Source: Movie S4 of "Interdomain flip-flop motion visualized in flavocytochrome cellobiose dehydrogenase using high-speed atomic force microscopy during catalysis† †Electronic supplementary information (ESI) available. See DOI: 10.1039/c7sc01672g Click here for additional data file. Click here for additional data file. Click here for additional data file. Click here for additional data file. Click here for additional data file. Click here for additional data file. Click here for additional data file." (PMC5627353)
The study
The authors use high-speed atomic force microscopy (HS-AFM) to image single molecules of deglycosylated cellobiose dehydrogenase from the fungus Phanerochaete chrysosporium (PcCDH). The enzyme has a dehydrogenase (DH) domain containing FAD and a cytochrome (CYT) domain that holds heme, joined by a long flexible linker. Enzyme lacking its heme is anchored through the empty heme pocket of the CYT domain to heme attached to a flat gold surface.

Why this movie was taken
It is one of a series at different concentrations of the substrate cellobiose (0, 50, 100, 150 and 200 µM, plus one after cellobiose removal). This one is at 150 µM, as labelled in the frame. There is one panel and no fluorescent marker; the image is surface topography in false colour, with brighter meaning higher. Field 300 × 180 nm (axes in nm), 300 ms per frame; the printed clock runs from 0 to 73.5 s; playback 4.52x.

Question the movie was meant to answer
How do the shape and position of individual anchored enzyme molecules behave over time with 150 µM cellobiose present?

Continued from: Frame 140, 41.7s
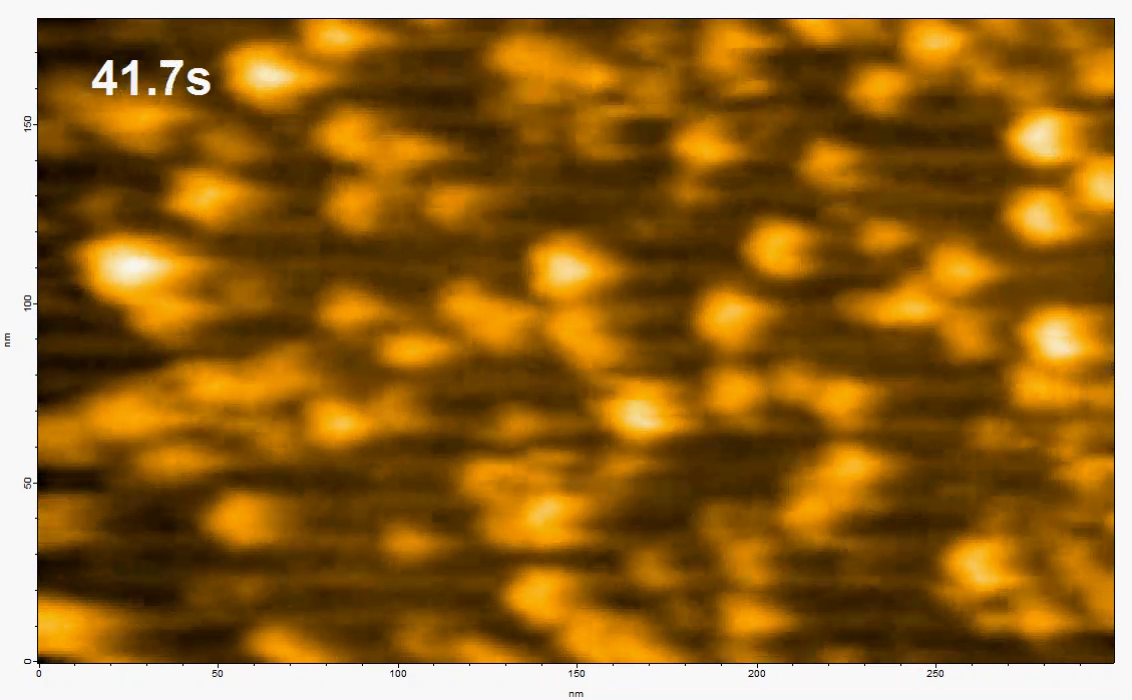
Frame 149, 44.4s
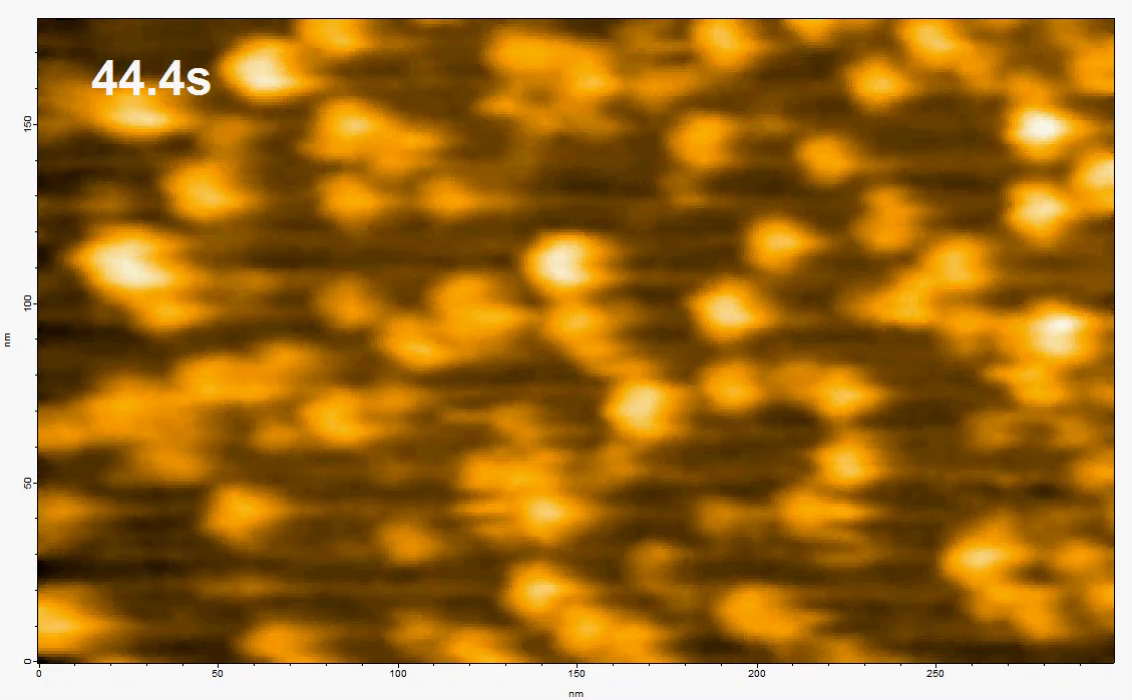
The enzymes keep their anchors, and the slanting body right of the lower centre again shows passing contact rather than a settled union. It necks at 42.3 s, broadens at 42.6 s, draws apart into two lobes by 43.5 s, merges again by 43.8 s, and at 44.4 s its lower half breaks into streaks while the upper lobe stays compact. This asymmetry suggests a steady upper part beside a looser one: perhaps a fixed CYT domain with its DH domain swinging on the linker, or a firmly held enzyme touching a weakly held neighbour. In the gap to its left, the lobe that appeared against the molecule below at 41.4 s rests there until 43.5 s, frays and is gone by 44.4 s, a two-second dwell about 14 nm from the patch's usual place.

Above the tall molecule near the lower right, a low lobe appears at 42 s, is nearly gone by 43.2 s, returns as streaks at 43.5–43.8 s and is absent again at 44.4 s. Such brief visits fit a tethered domain or loose enzyme moving faster than the scan. Tall molecules share only a drift of about 1 nm and a general brightening, so nothing indicates a concerted response to cellobiose.

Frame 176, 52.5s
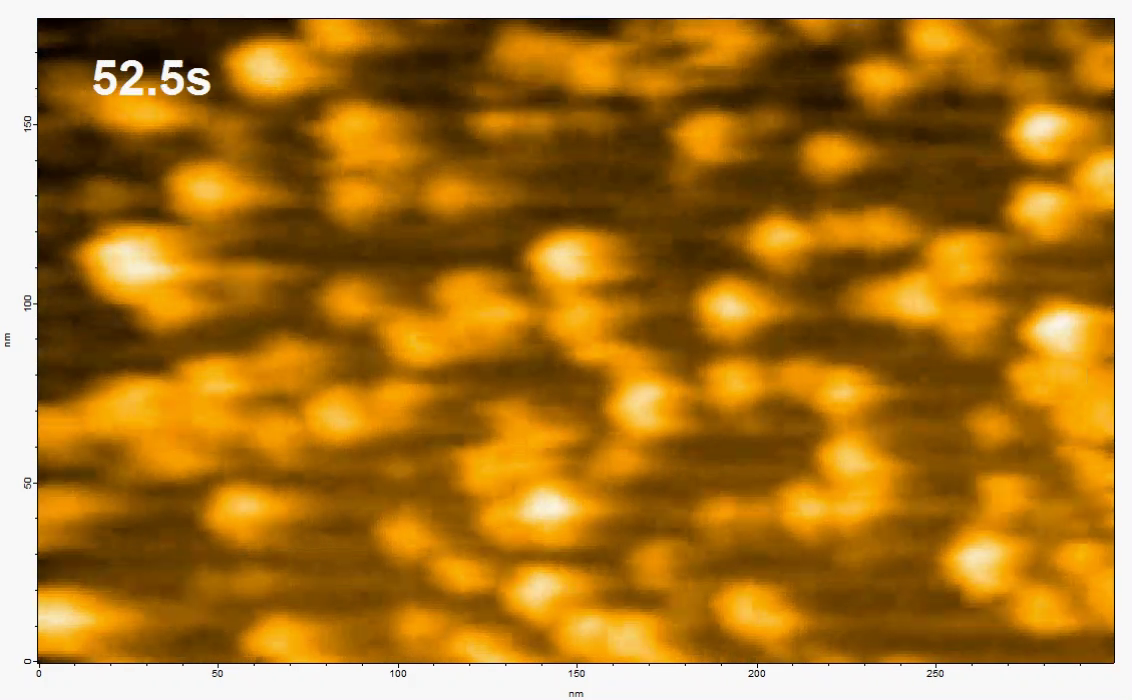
The anchored enzymes still hold their sites past 52 s, and one low segment to the right of the central pair changes its favoured position. It stands upright at 44.4 s and compact at 48.6 s, and for the previous 40 s it touched its left neighbour in only about one frame in seven. From 49.2 s it lies sideways against that neighbour in every frame through 52.5 s. The neighbour barely moves, so a DH domain that has found a new resting contact is plausible, though a loose enzyme resting in a new orientation would look alike. The change begins before the tails lengthen, so poor tip tracking does not explain it.

The low partner beneath the upper tall central molecule makes briefer contacts: it reaches the lower tall one as a continuous strand at 48.3–48.9 s, has parted from it by 50.1 s, is a lobe at 51 s and stretches out thinly again by 52.5 s. This is the junction that bridged at 21.9 and 39.6 s. Near the right edge, low material beneath the tall molecule fills out into a broad mass, probably more than one enzyme can supply. A slight field-wide paling around 47–48 s is a contrast shift, so it gives no evidence of a shared cellobiose response.

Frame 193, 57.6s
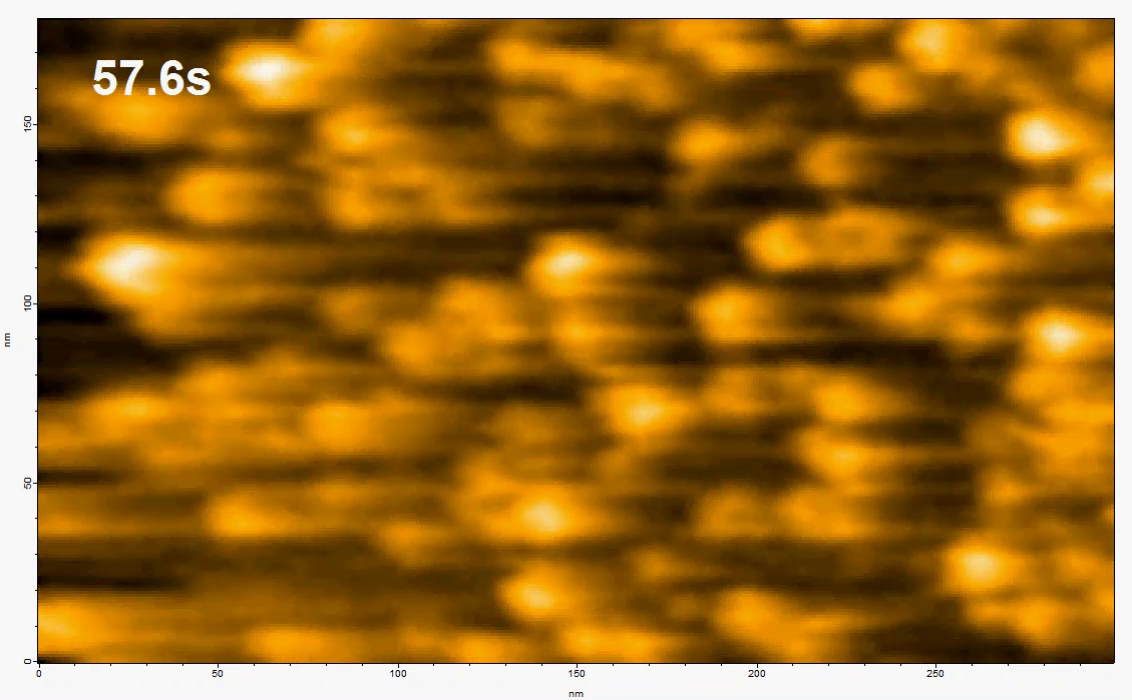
The anchored enzymes keep their sites, and the low segment that settled sideways now switches reversibly between two orientations. It stays sideways through 53.4 s, and one frame later it stands upright and apart from its left neighbour as a two-lobed body, with one lobe near its old place and the other now above it. It holds this from 53.7 to 54.6 s, folds back toward the neighbour at 54.9 s, is upright again at 55.2 s, and lies across the gap from 55.8 s through 57.6 s. It also stood upright at 44.4 s, so it revisits the same two positions while the compact neighbour barely moves. One lobe that stays while another swings fits a DH domain pivoting about a fixed CYT domain, although a separate, loosely tethered enzyme could do it too.

Nearer the right edge, two low lobes dissolve into streaks at 54.3–55.2 s and partly re-form by 55.8 s, probably moving faster than the scan. The slanting body shows a notch between its lobes at 57.6 s, but they remain in contact. Field-wide trailing at 57.6 s reflects poorer tip tracking, so the general smearing is not a shared response to cellobiose.

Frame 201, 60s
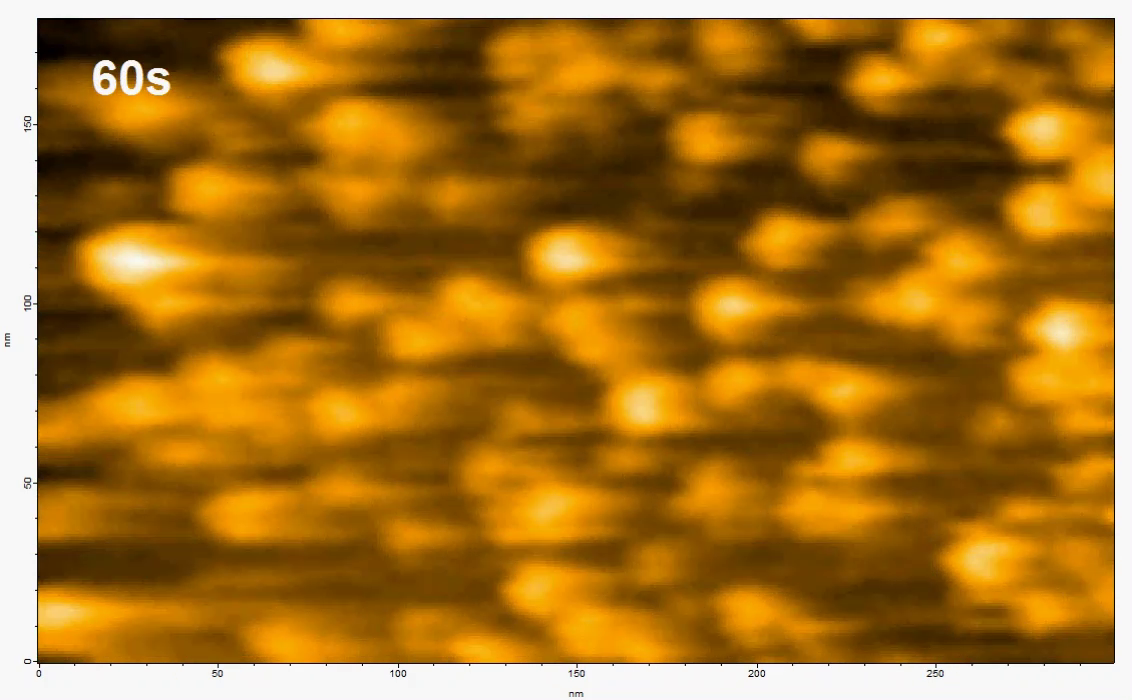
The anchored enzymes hold their sites for a full minute in 150 µM cellobiose, and the pivoting low segment adds intermediate arrangements. It lies across the gap at 57.6–58.5 s, leans upward toward another neighbour at 58.8 s and is stretched sideways again by 59.1–59.4 s. At 59.7 s it breaks up, and by 60 s it is a thinner patch set apart from its compact neighbour. A DH domain on a flexible linker could sample several loose contacts like these, and a separate, weakly held enzyme could too.

The slanting body's lobes stay in contact through 59.1 s and pull partly apart at 60 s, another loosening. The low partner beneath the upper tall central molecule again joins the lower tall one, from 59.1 to 60 s, and both tall molecules stay put. Near the right edge, the broad mass frays at 57.9 s and resolves into several lobes, one staying compact beneath its tall partner, which supports more than one enzyme there. These local rearrangements show no shared timing.

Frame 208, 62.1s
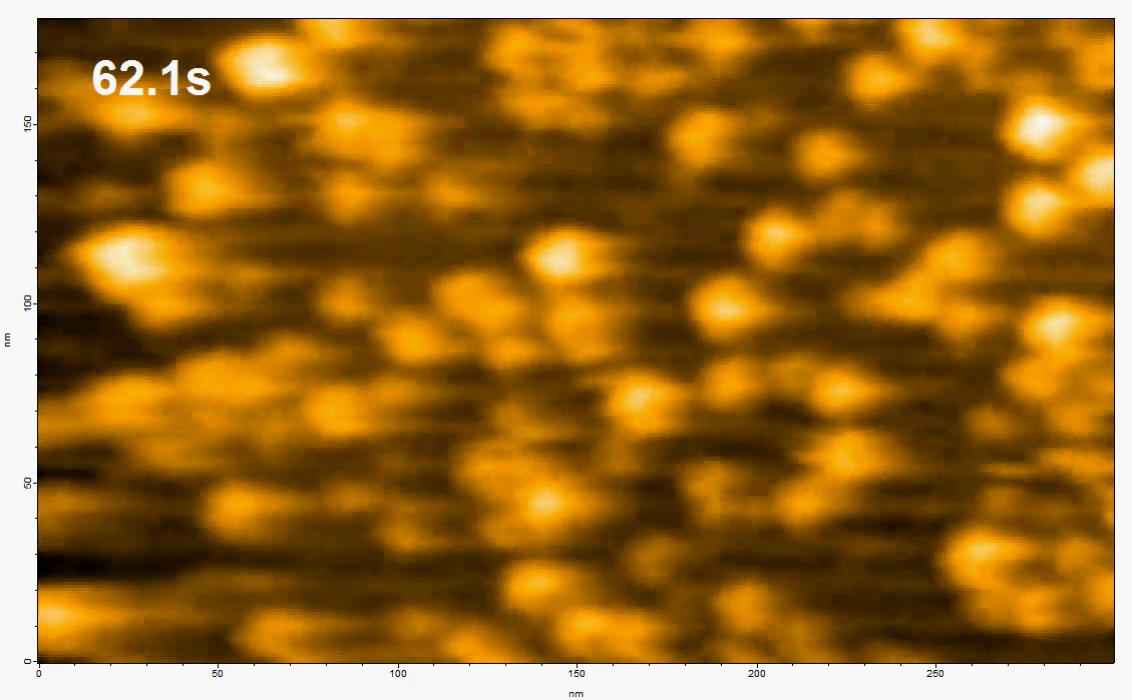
The enzymes keep their anchors while their low parts rearrange, and the pivoting segment returns to its compact neighbour soon after standing apart. It gathers into a lobe by 60.3 s, bridges the gap from 60.6 to 61.5 s, breaks into streaks reaching upward and apart at 61.8 s, and forms a ragged lobe against its neighbour at 62.1 s. The separations at 60 and 61.8 s each lasted only a frame or two, as a tethered DH domain's would, though a weakly held enzyme could return as fast.

The low partner beneath the upper tall central molecule slants toward the lower tall one, draws back by 61.2 s, reaches out again by 61.5–61.8 s and is a compact lobe at 62.1 s, so one extension cycle takes about a second. The lower tall molecule briefly gains a low shoulder at 61.2 s, perhaps a passing domain or loose neighbour. Tails shorten field-wide by 62.1 s through better tip tracking, so this is not a shared response to cellobiose.

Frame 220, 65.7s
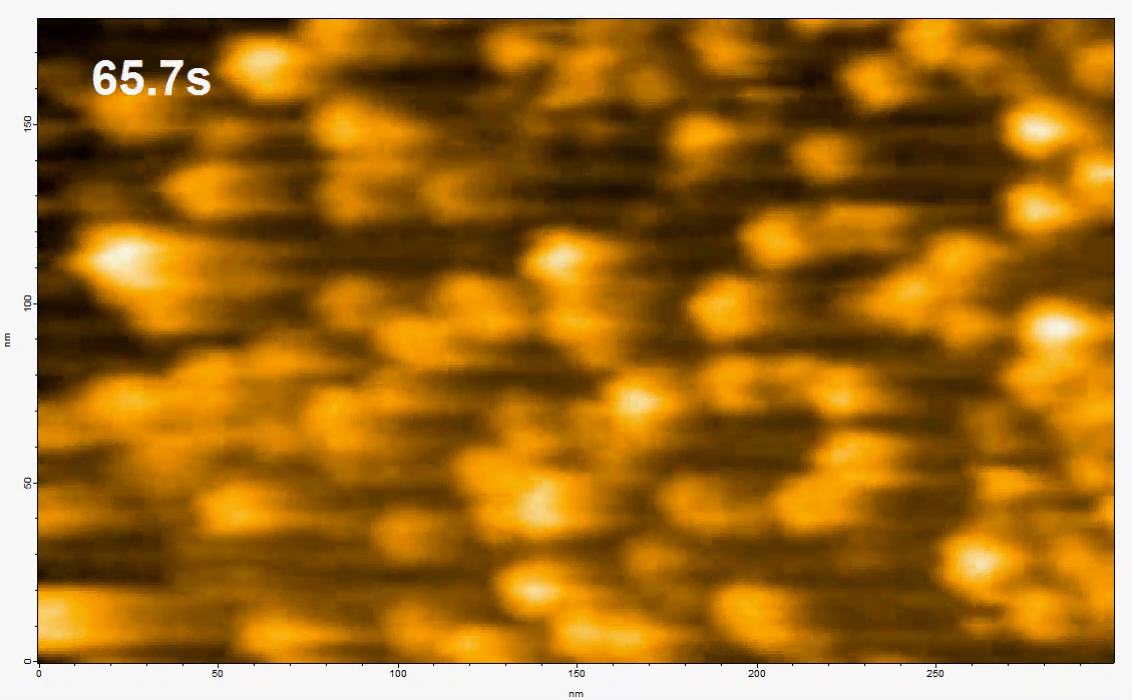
The enzymes keep their anchors, while one low segment makes repeated extended contacts. The low partner beneath the upper tall central molecule reaches the lower tall one at 62.7 s and 63.3 s, loosening between these at 63 s and breaking at 63.6 s, then holds a continuous strand from 63.9 to 65.1 s and draws back by 65.4–65.7 s as both tall molecules stay in place. The longest unbroken contact here is therefore about 1.5 s, like the one at 21.3–22.5 s. A DH domain lingering against a neighbour on its linker would fit, as would a loose enzyme wedged between the two.

The gap patch right of the lower-centre molecule thins to streaks at 63.6–64.2 s, pauses as a compact lobe at 64.5–64.8 s, and is a broad lobe at 65.4–65.7 s, so its matter was probably moving too fast to scan rather than gone. The slanting body's two lobes close up at 62.7 s and stay together. The pivoting segment ends stretched flat against its compact neighbour. In the lower-right cluster, a bright compact particle separates from its low companions, supporting several enzymes there. Timings remain independent, with no shared response to cellobiose.

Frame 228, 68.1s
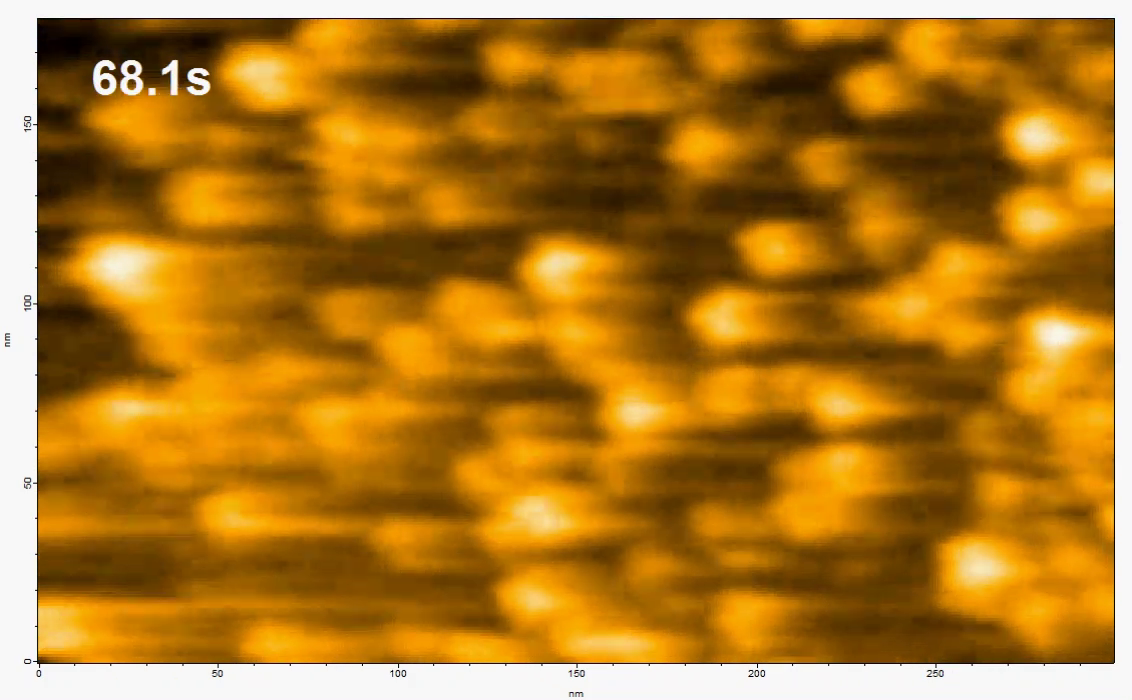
The enzymes keep their anchors, drifting together by only about 2 nm, while the pivoting low segment swings away from its compact neighbour again. It leans upward at 66.0 s, lies flat at 66.3–66.9 s, frays at 67.2–67.5 s and stands upright and apart by 67.8–68.1 s. The neighbour hardly moves. Because the segment stood this way at 54–55 s too, it appears to revisit a preferred position, as a DH domain swinging on its linker might, although a weakly held enzyme could hop between the same contacts.

The low partner beneath the upper tall central molecule reaches out again, forming an unbroken strand to the lower tall one from 66.9 s to 68.1 s, so this contact recurs. The slanting body's two lobes stay joined, as they have since 62.7 s, outlasting their earlier brief contacts, while the nearby gap patch breaks into streaks, partly re-forms and fades. Tails are at their longest here, which blurs neighbours together and can make contacts look firmer. The separate timings still give no sign of a concerted cellobiose response.

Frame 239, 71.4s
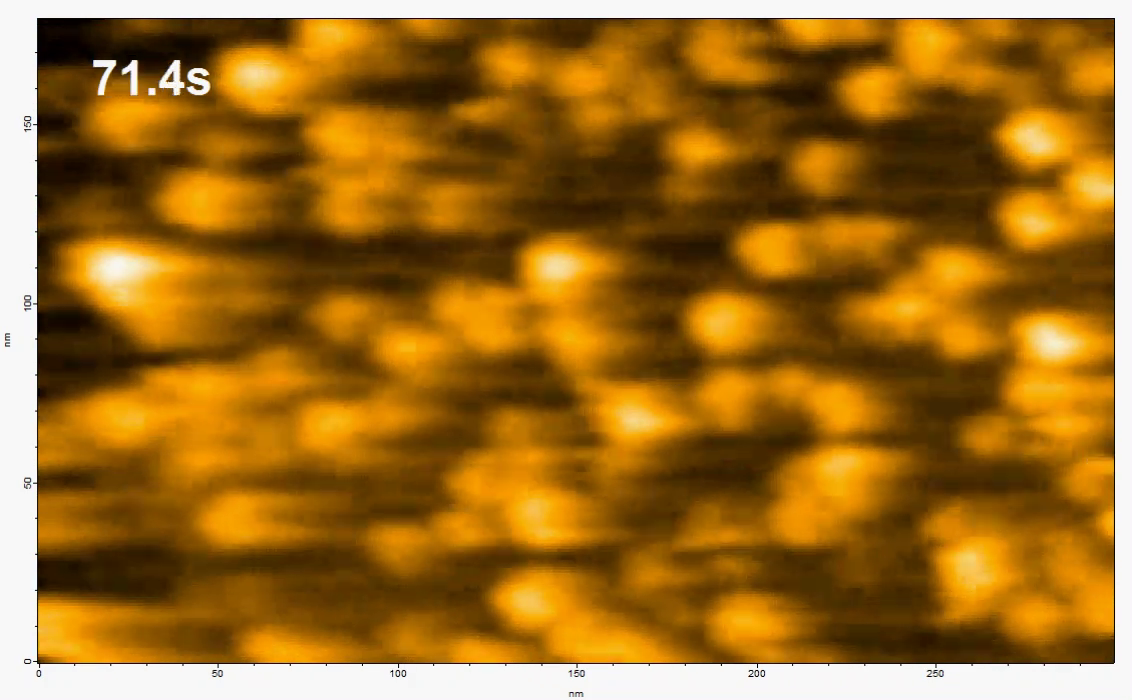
The enzymes keep their anchors while the pivoting low segment returns to its sideways contact and stays there. Upright and apart at 68.1 s, it lies against its compact neighbour one frame later, at 68.4 s, and appears that way through 71.4 s. A DH domain on its linker could switch this quickly and then dwell for about 3 s against a neighbour, though a weakly held enzyme remains possible and short excursions could go unseen.

Near the right edge, a low lobe above the tall lower-right molecule frays at 69.3 s, shifts sideways at 69.6 s, gathers again at 70.2 s and at 70.8–71.1 s, and is gone at 71.4 s, when a low nub appears at that molecule's upper left. The nub could be the same loose material or a second domain; the frames cannot link them. The tall molecule's outline also roughens, but its site holds.

The slanting body's lobes stay joined, so such contacts can last many seconds. The central strand holds unbroken until 69.9 s, about 3 s in all, breaks at 70.2 s and has drawn back by 70.8 s. Long tails around 68–70 s may exaggerate these contacts. These independent timings still show no concerted response to cellobiose.

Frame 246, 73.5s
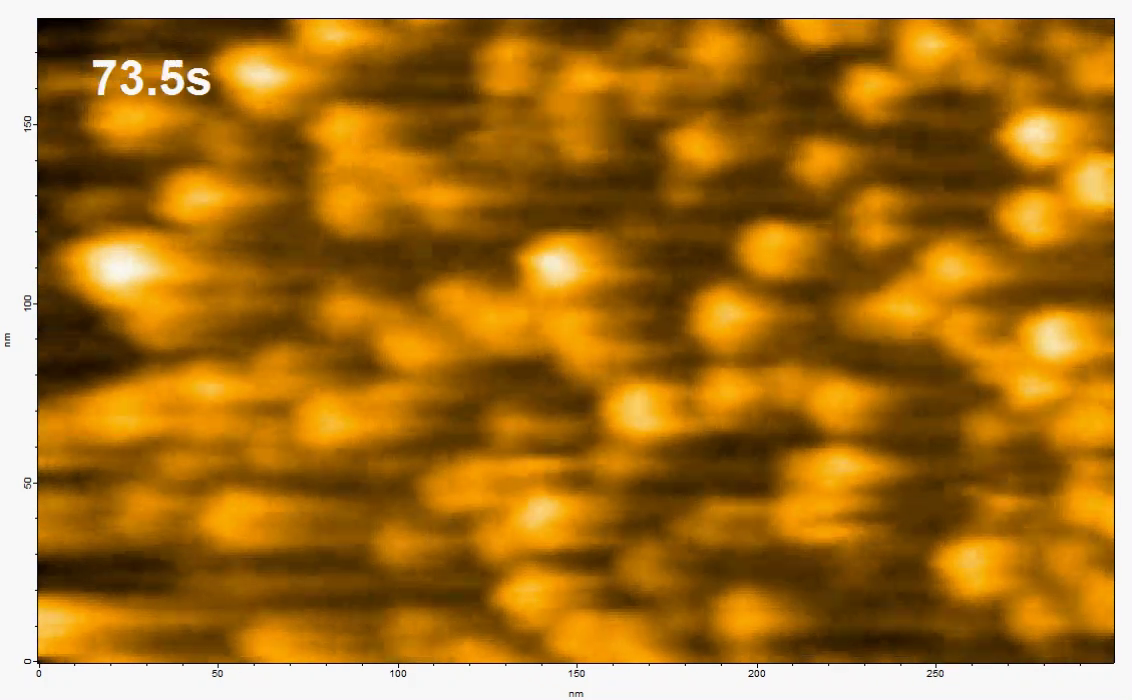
The anchored enzymes end the movie on their sites after 73.5 s in 150 µM cellobiose, while their low parts are still moving. The pivoting segment leaves its sideways contact: it frays at 71.7 s, closes up at 72.0 s, stands apart by 72.3 s and as upright streaks at 72.6 s, bridges back to its compact neighbour at 73.2 s and is upright and apart again one frame later. Having just dwelt for about 3 s, it now switches within 300 ms, as a DH domain on a flexible linker could, or a weakly held enzyme.

The slanting body's lower half frays from 73.2 s while its upper lobe stays compact, repeating the asymmetry at 44.4 s. Beneath the tall right-edge molecule, the broad mass gives way to a compact lobe with a strand toward the next enzyme. The lobe above the tall lower-right molecule, absent at 71.4 s, is back at 71.7 s, so it was probably only displaced.

The movie thus shows lasting anchorage with local, unsynchronised mobility; whether cellobiose speeds it cannot be read from one concentration.

